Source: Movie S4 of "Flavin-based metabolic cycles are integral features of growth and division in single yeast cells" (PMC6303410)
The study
The authors grow unsynchronized budding yeast (CEN.PK strain) in a microfluidic device that holds short single rows of cells in separate traps under flowing medium, and follow natural flavin fluorescence in single cells alongside cell division, in several media, with a drug and in mutants.

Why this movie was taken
It shows the cyt1Δ strain, which lacks cytochrome c1, a component of mitochondrial respiration, in 1X YNB medium with 1% glucose at 30 °C. Left: grey-scale fluorescence of one row of cells, apparently the flavin channel (oxidized flavins fluoresce; reduced forms hardly do). Right: a graph of flavin fluorescence against time (circles, measurements; cyan, apparently the smoothed curve). The paper tracks one cell at the bottom of each trap, so the graph is probably that of the lowest cell. Vertical dashed lines probably mark separation of mother and daughter nuclei, as in the paper's figures. One image every 10 min, printed clock 0 to 1090 min. Scale bar 5 µm.

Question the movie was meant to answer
How does flavin fluorescence behave over time in a cell without CYT1, and how does it relate to cell division, if at all?

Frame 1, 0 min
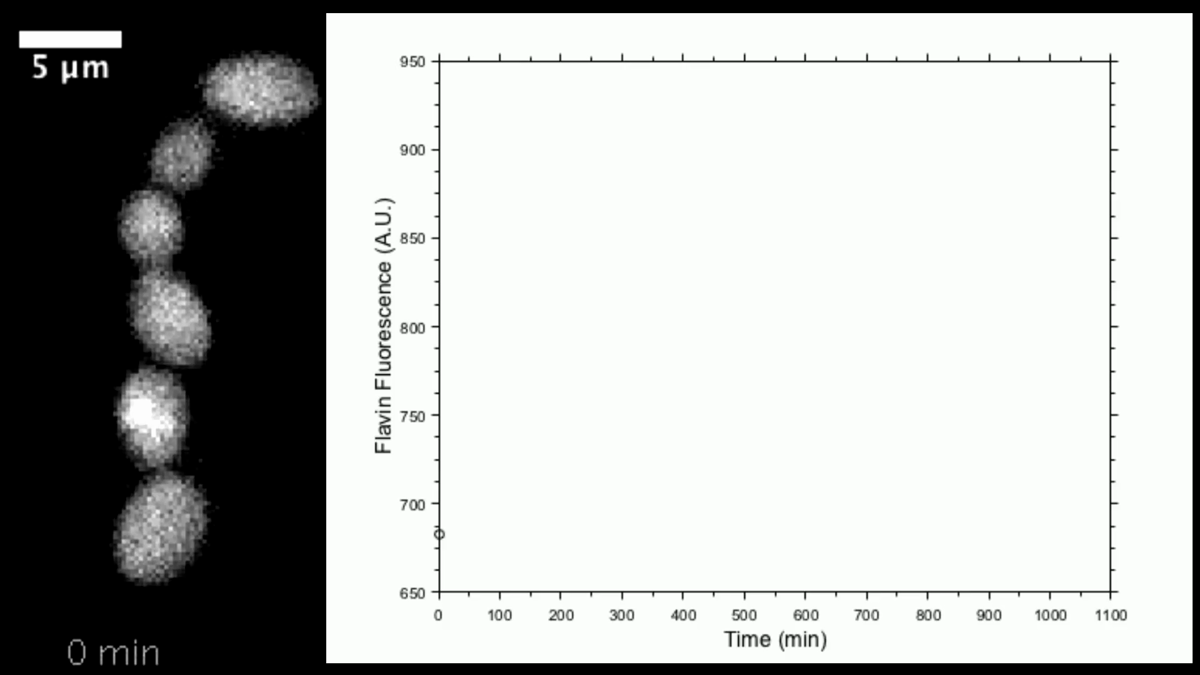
Six budding yeast cells without cytochrome c1 sit in single file in a trap, fed by flowing 1% glucose medium. Their fluorescence is natural, coming from flavin cofactors (FAD and FMN) of redox enzymes, many of them mitochondrial, which glow when oxidized and go dark on accepting electrons. Normally, mitochondrial flavoproteins such as the NADH dehydrogenases and succinate dehydrogenase pass electrons to ubiquinone, then through complex III to cytochrome c and oxygen. Cytochrome c1 is a core part of complex III, so these cells should be unable to respire and must live by fermenting glucose. In other work, respiring yeast show metabolic cycles in flavin redox state, often coupled to division; the test here is whether any such rhythm survives without the respiratory chain.

At the start, every cell has measurable signal, spread fairly evenly with no mitochondrial network resolved. The lowest cell, probably the one plotted, reads about 683 units, a single point that cannot show its phase or trend. Its neighbour holds an intense patch that probably reflects some local autofluorescent material or a cell in poor condition rather than flavin redox state. The smaller cells may be younger daughters, but cell cycle stages cannot be read from this frame.

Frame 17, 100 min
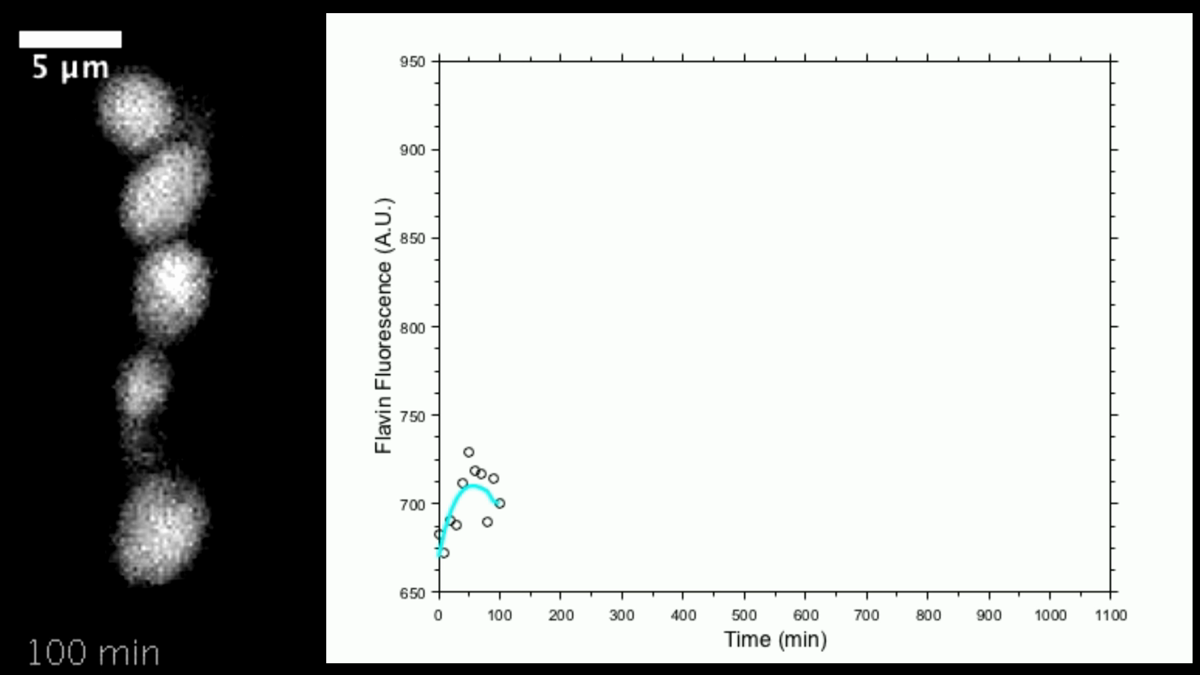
The lowest cell's flavin pool becomes slightly more fluorescent, then begins to fall back: readings climb from about 680 to 730 units by 50 min and scatter between about 690 and 720 afterwards. If this reflects redox state, the flavins became a little more oxidized without a working complex III, but flavoprotein content could also have changed. Neighbouring points differ by up to about 25 units, so one shallow hump does not establish a rhythm. No nuclear separation is marked yet.

The cells are growing, presumably on fermentation. By 60-70 min a small bud appears, apparently from the lower side of the cell with the intense patch, and it enlarges to 100 min, helping push the cells above it up the trap. This budding weakens my earlier suggestion that this cell is in poor condition. A fainter body below the bud may be another new bud, perhaps from the lowest cell, but its parent is unclear. The two uppermost original cells left by 50 min, probably carried off by the flow.

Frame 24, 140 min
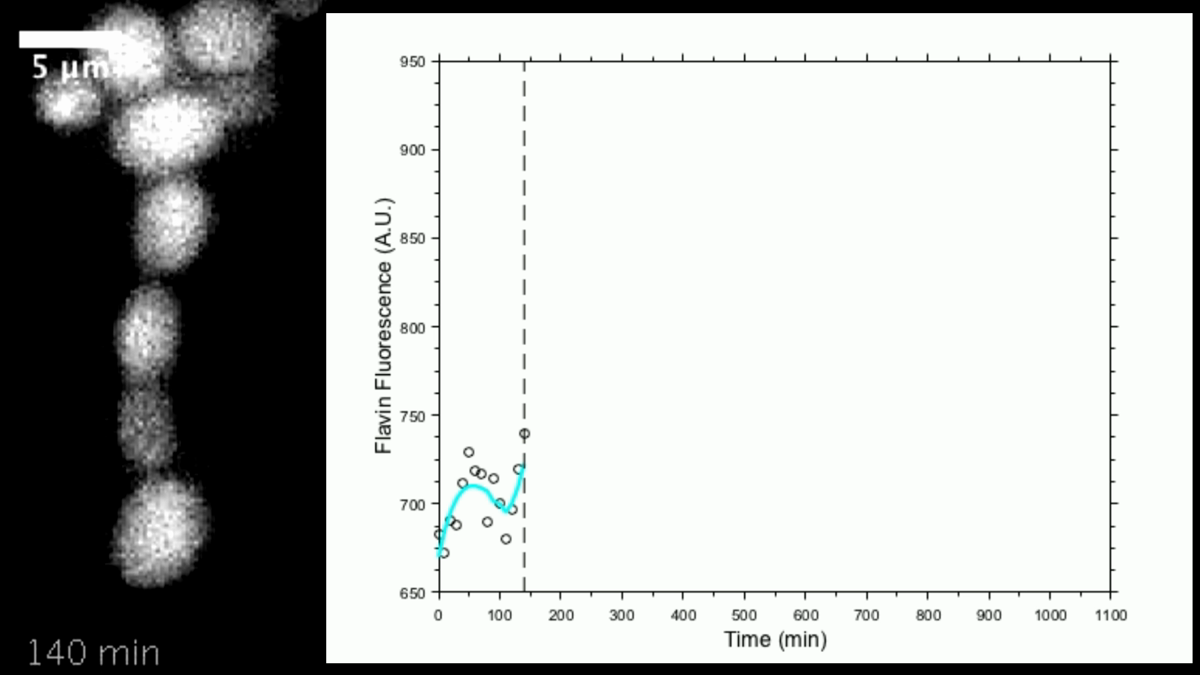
The lowest cell's flavin pool swings upward as the cell goes through what is probably nuclear division. Its reading bottoms out near 680 units at 110 min, then climbs at three successive time points to about 740 at 140 min, where the first division line falls. That steady rise of about 60 units exceeds the earlier point-to-point scatter, so a net shift toward oxidized flavins is plausible without cytochrome c1, perhaps through changing NADH supply or reoxidation by routes other than the respiratory chain. More flavoprotein per cell could also contribute, and a single division cannot show coupling.

The dim body next to the lowest cell enlarges steadily, and the division mark makes it more likely to be that cell's bud, although it touches the cell above too. It is probably dim because it is thin and still holds little flavoprotein.

Another dim bud grows from a cell higher up. By 140 min more cells crowd the upper end; the brightening there may include their overlapping light.

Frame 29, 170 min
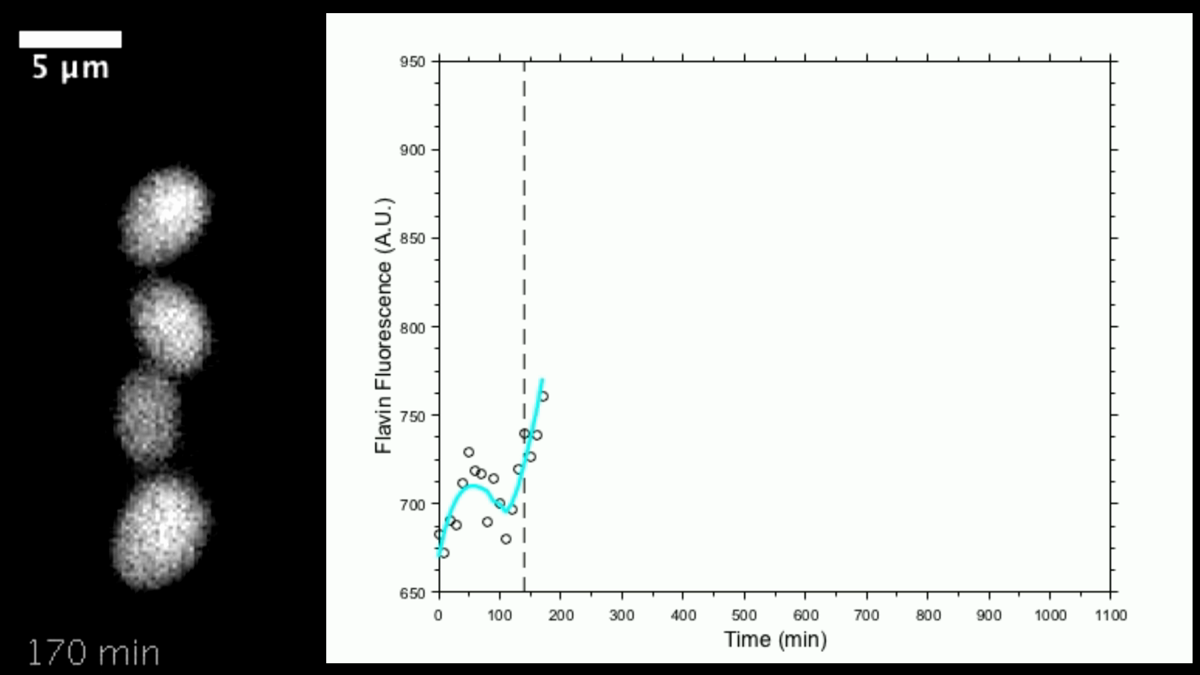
The lowest cell's flavin signal keeps rising after the marked division. It dips to about 727 units at 150 min, recovers to about 739, then reaches about 761 at 170 min, its highest value so far. The division line therefore falls within a climb that began near 110 min and does not mark its peak. The cell may be reoxidizing its flavins, or accumulating flavoprotein after division. The last point alone is within the usual scatter, and the smoothed curve's steep end may still be revised as points are added.

The crowd at the upper end leaves between 150 and 160 min, probably swept away by the flow. Since the reading rises after they go, their stray light cannot explain it.

The dim cell grows slightly but remains much dimmer than its neighbours. The cell above it pivots by 170 min while the dim cell stays against the lowest cell, which modestly supports its being the lowest cell's daughter. Physical separation of that pair is not visible.

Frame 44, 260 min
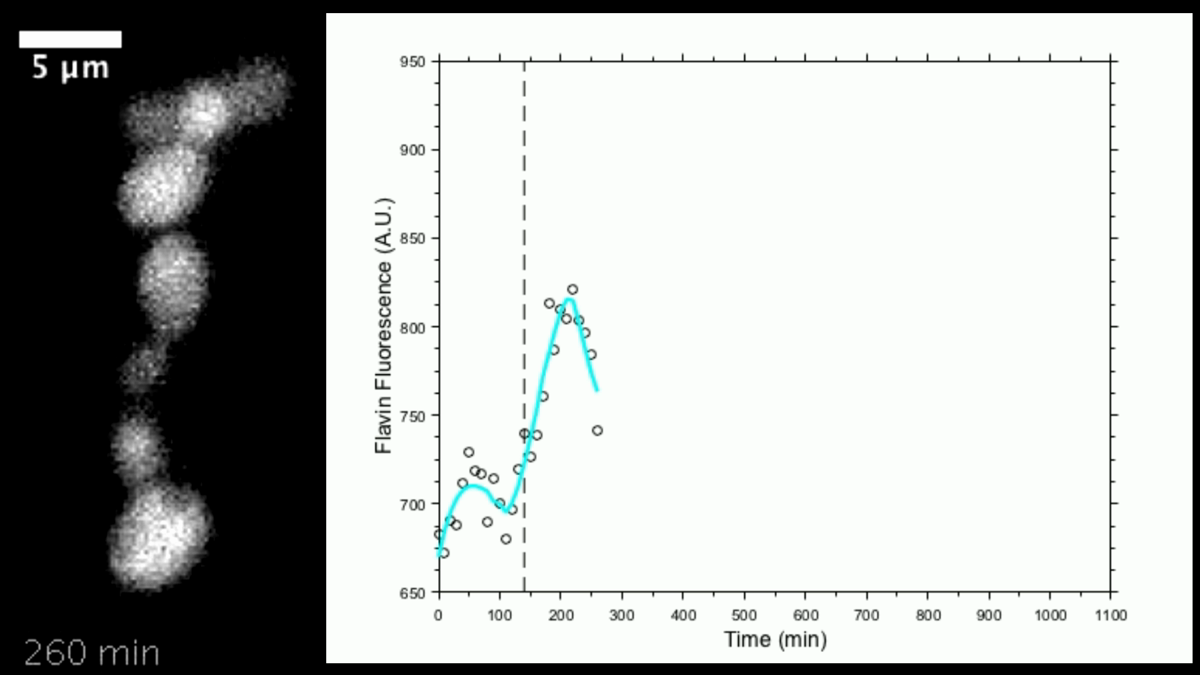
The lowest cell's flavins complete a large rise and turn back without cytochrome c1. Readings reach about 813 units at 180 min, hover near 790-820, peak at 220 min, then fall to about 742 by 260 min. The roughly 140-unit climb from the 110 min low far exceeds the scatter, so this swing does not need an intact complex III. It peaks about 80 min after the marked division.

The turn coincides with a new bud: by 220 min the dim daughter has moved away from the lowest cell, and a small bud appears on the cell's upper side and enlarges. Budding may bring a shift toward reduced flavins, perhaps as biosynthesis changes NAD(P)H supply. Flavoprotein passing into the bud or dilution by growth could also lower the signal, as could dim bud pixels if measured.

The daughter, apparently now cycling itself, sends out a bud from its lower end by 240 min. One full swing still cannot establish a rhythm.

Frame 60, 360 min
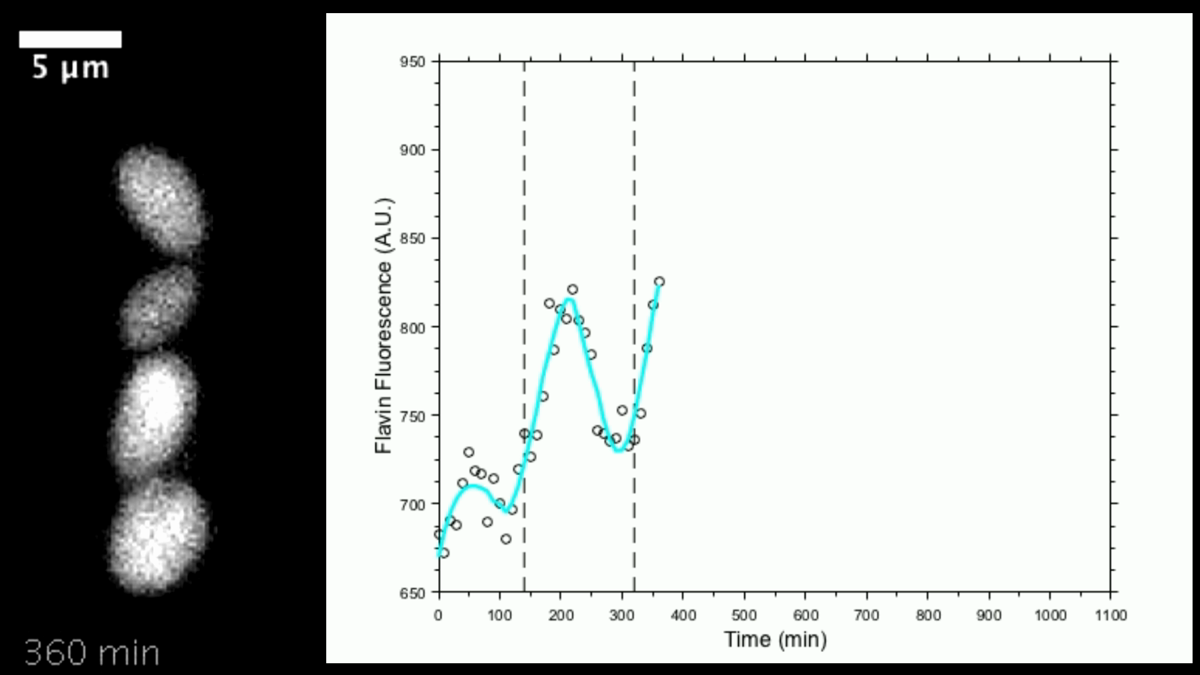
The lowest cell finishes one full flavin swing and begins another around its next division, the first real sign of a rhythm without cytochrome c1. Readings settle near 735-740 units from 260 to 320 min, confirming the sharp fall, while the bud grows nearly to its mother's size. The second division is marked at 320 min, 180 min after the first. The signal then climbs to about 825 by 360 min, again around division, and the smoothed troughs are also about 180 min apart. A metabolic shift toward oxidized flavins late in the cycle fits both rises, although two divisions make coupling suggestive only.

A 90-unit gain in 40 min seems quick for flavoprotein accumulation, but light from the now very bright new daughter could add to it. The second trough is higher than the first, so the baseline may be drifting upward.

The first daughter's bud enlarges but remains dimmer than its neighbours, so cells differ even in shared medium.

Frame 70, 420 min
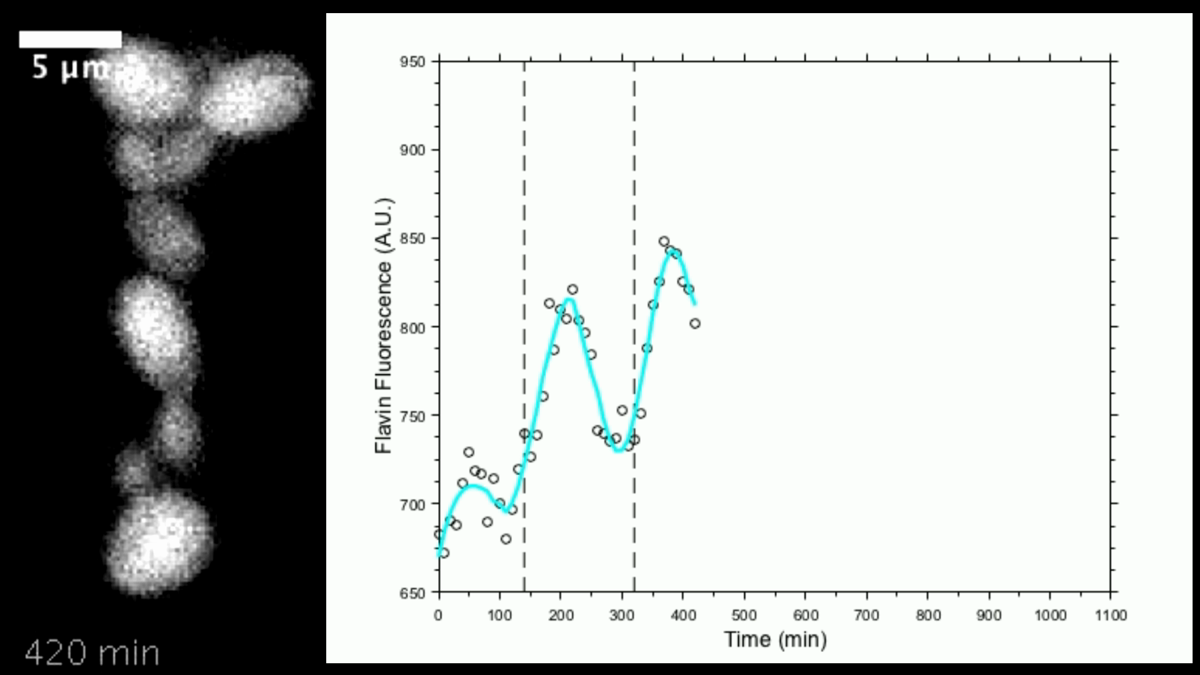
The lowest cell's flavins complete a second rise and turn back, so the swing repeats without cytochrome c1. Readings top out near 848 units at 370 min, hold around 840 to 390 min, then fall to about 802 by 420 min. The smoothed peaks lie roughly 170 min apart, each about 65-75 min after a marked division. Two similar swings strengthen the case for a rhythm linked to the cell cycle, though they cannot prove what drives it.

The fall again accompanies budding: by 420 min a small dim bud sits on the lowest cell's upper side, while its newest daughter carries one at its lower end. A return toward reduced flavins as the cell commits to growth remains plausible, with dilution into the bud an alternative. The daughter's move away may also remove some stray light, but the turn began while it was still adjacent.

Farther up, another dim bud grows from an uncertain parent; the bright cells at the top probably arrived with the flow.

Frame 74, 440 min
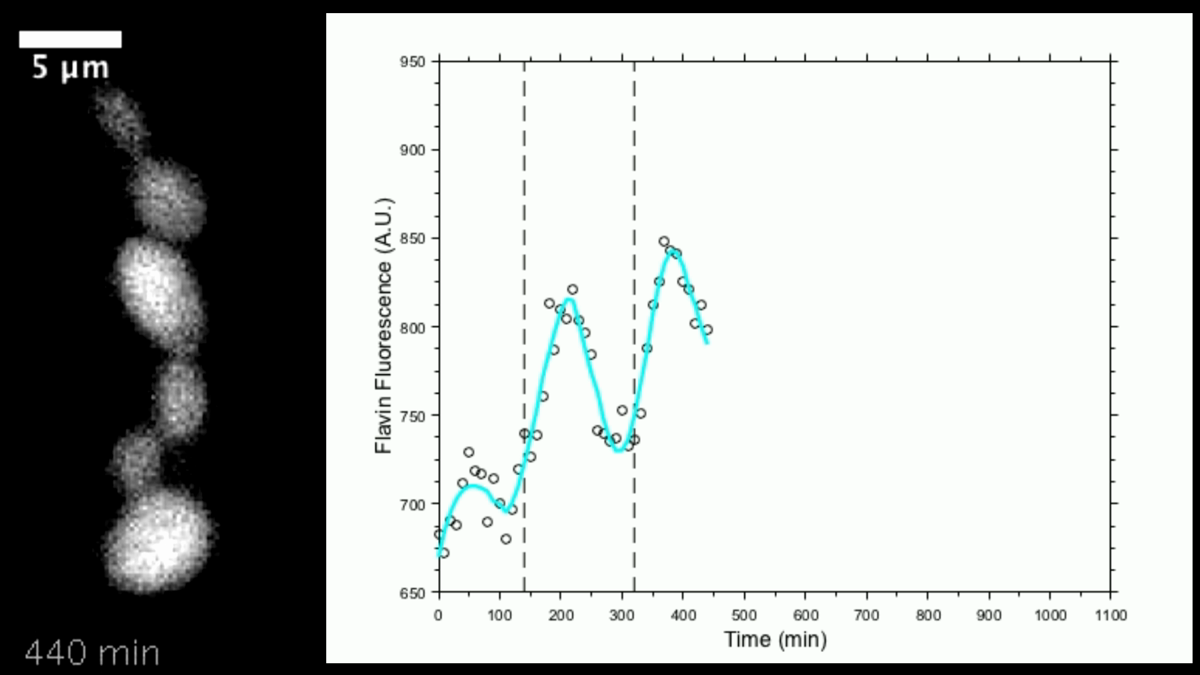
The lowest cell is building its third bud while its flavin signal stays in the declining phase. The reading goes from 802 to 812 and then 798 units, so the last points alone are scatter, but the cell remains about 50 units below its 370 min peak. The bud on its upper side has visibly enlarged, and so has the bud on its newest daughter. The pairing of decline with bud growth therefore holds for a second cycle. It fits flavins becoming more reduced as biosynthesis proceeds, or flavoprotein being diluted into new cell volume; these readings cannot separate the two.

Between 430 and 440 min the bright cells at the upper end leave, probably swept off by the flow. The lowest cell's reading drops only about 14 units, within its usual scatter, so stray light from those distant cells contributes little to the swing. Both growing buds remain dimmer than their mothers, probably in part because they are thin. No third nuclear division is marked yet.

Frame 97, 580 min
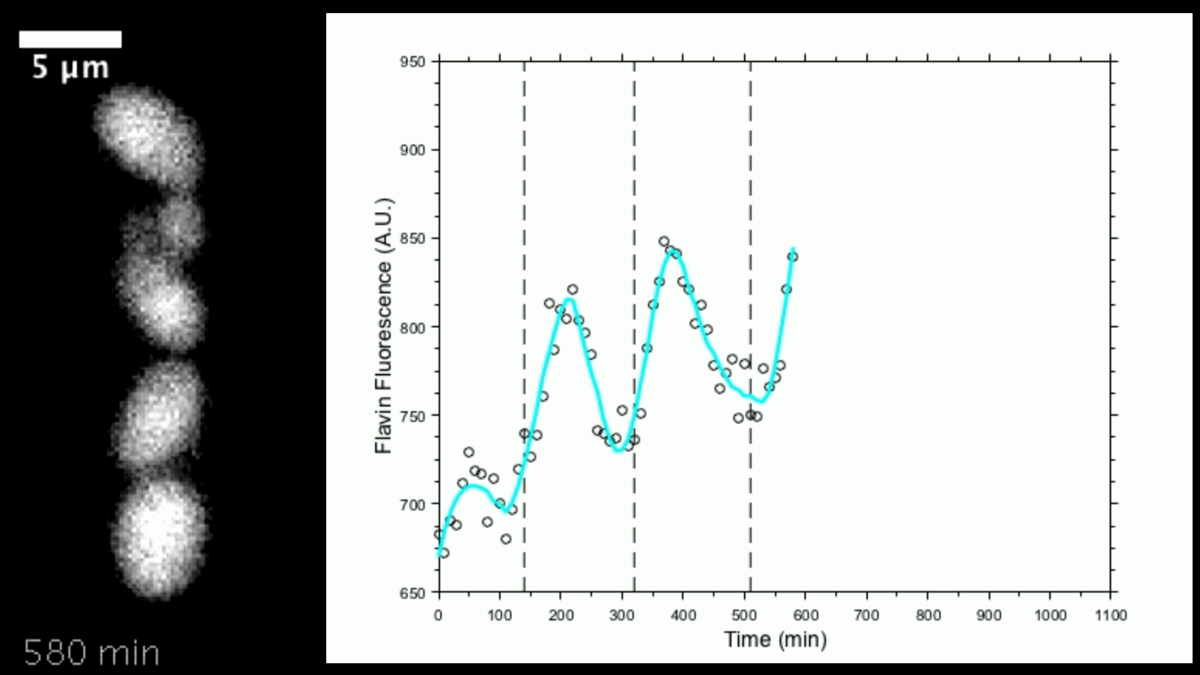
The lowest cell's flavins swing up a third time without cytochrome c1, but later relative to division. The signal falls from 798 units at 440 min to about 765 by 460 min, then scatters between about 750 and 780 until 560 min while the bud enlarges. The third division is marked at 510 min, 190 min after the second, so the cell cycle keeps its pace. Only afterwards does the signal climb, slowly at first, then to about 839 by 580 min. The first rise began before its division mark and the second around it, so my earlier placing of the oxidized shift late in the cycle needs loosening; any coupling has variable timing.

The lowest cell abruptly turns upright between 560 and 570 min, beside its new daughter, just as the reading jumps from about 778 to 821 units. Daughter release might allow this, and the new orientation could add to that one step, though the signal gains another 20 units or so afterwards without further turning. The daughter's own brightness hardly changes from 550 to 580 min, so its stray light is an unlikely cause.

Farther up, small dim buds appear around the two older descendants, with uncertain parentage, so proliferation continues.

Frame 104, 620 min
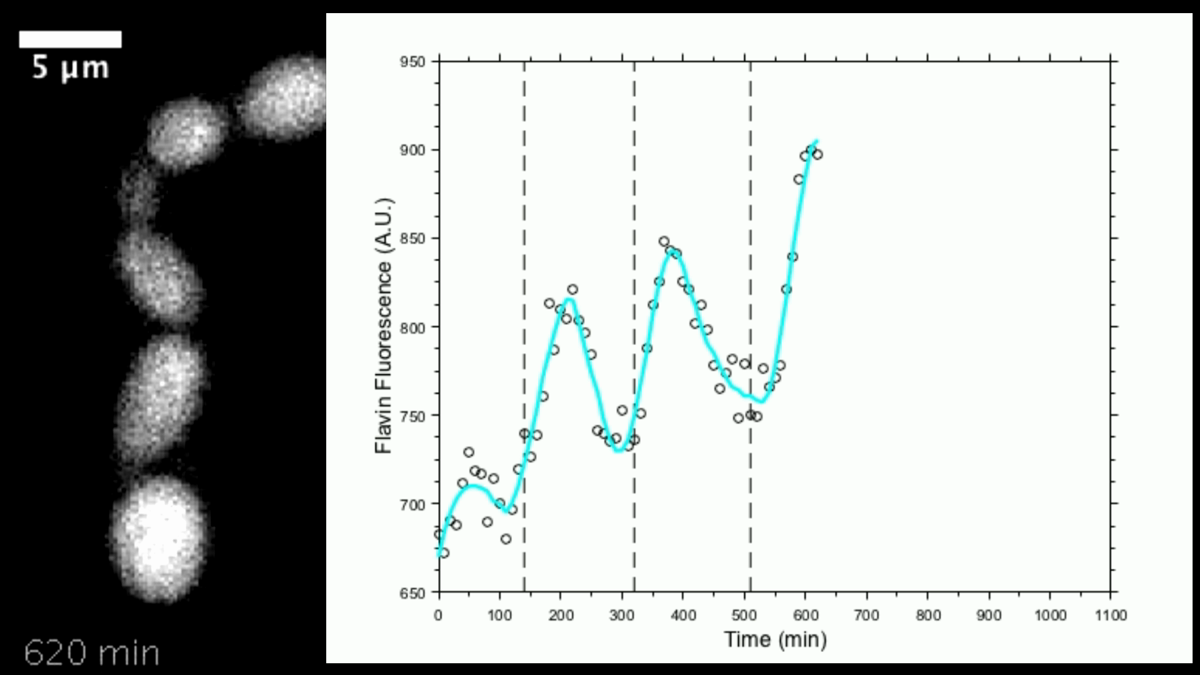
The lowest cell's flavin pool reaches its highest level so far and levels off, the third peak without cytochrome c1. Readings go from 839 to 883 and 896 units by 600 min, then hold near 897-900. The plateau begins about 90-100 min after the third marked division, later than the earlier peaks, and a fall has yet to confirm the turn. The cell stays upright throughout, and its newest daughter dims somewhat, so neither reorientation nor the daughter's stray light readily explains this continued gain. Oxidation of flavins remains plausible, but rising peaks suggest slow flavoprotein accumulation on top of the swings.

A dim extension appears at the junction between the lowest cell and that daughter, perhaps a new bud of uncertain parentage.

Farther up, a small cell brightens and enlarges as the chain bends outward. A dim bud stays against the older descendant below, which probably makes that cell its mother.

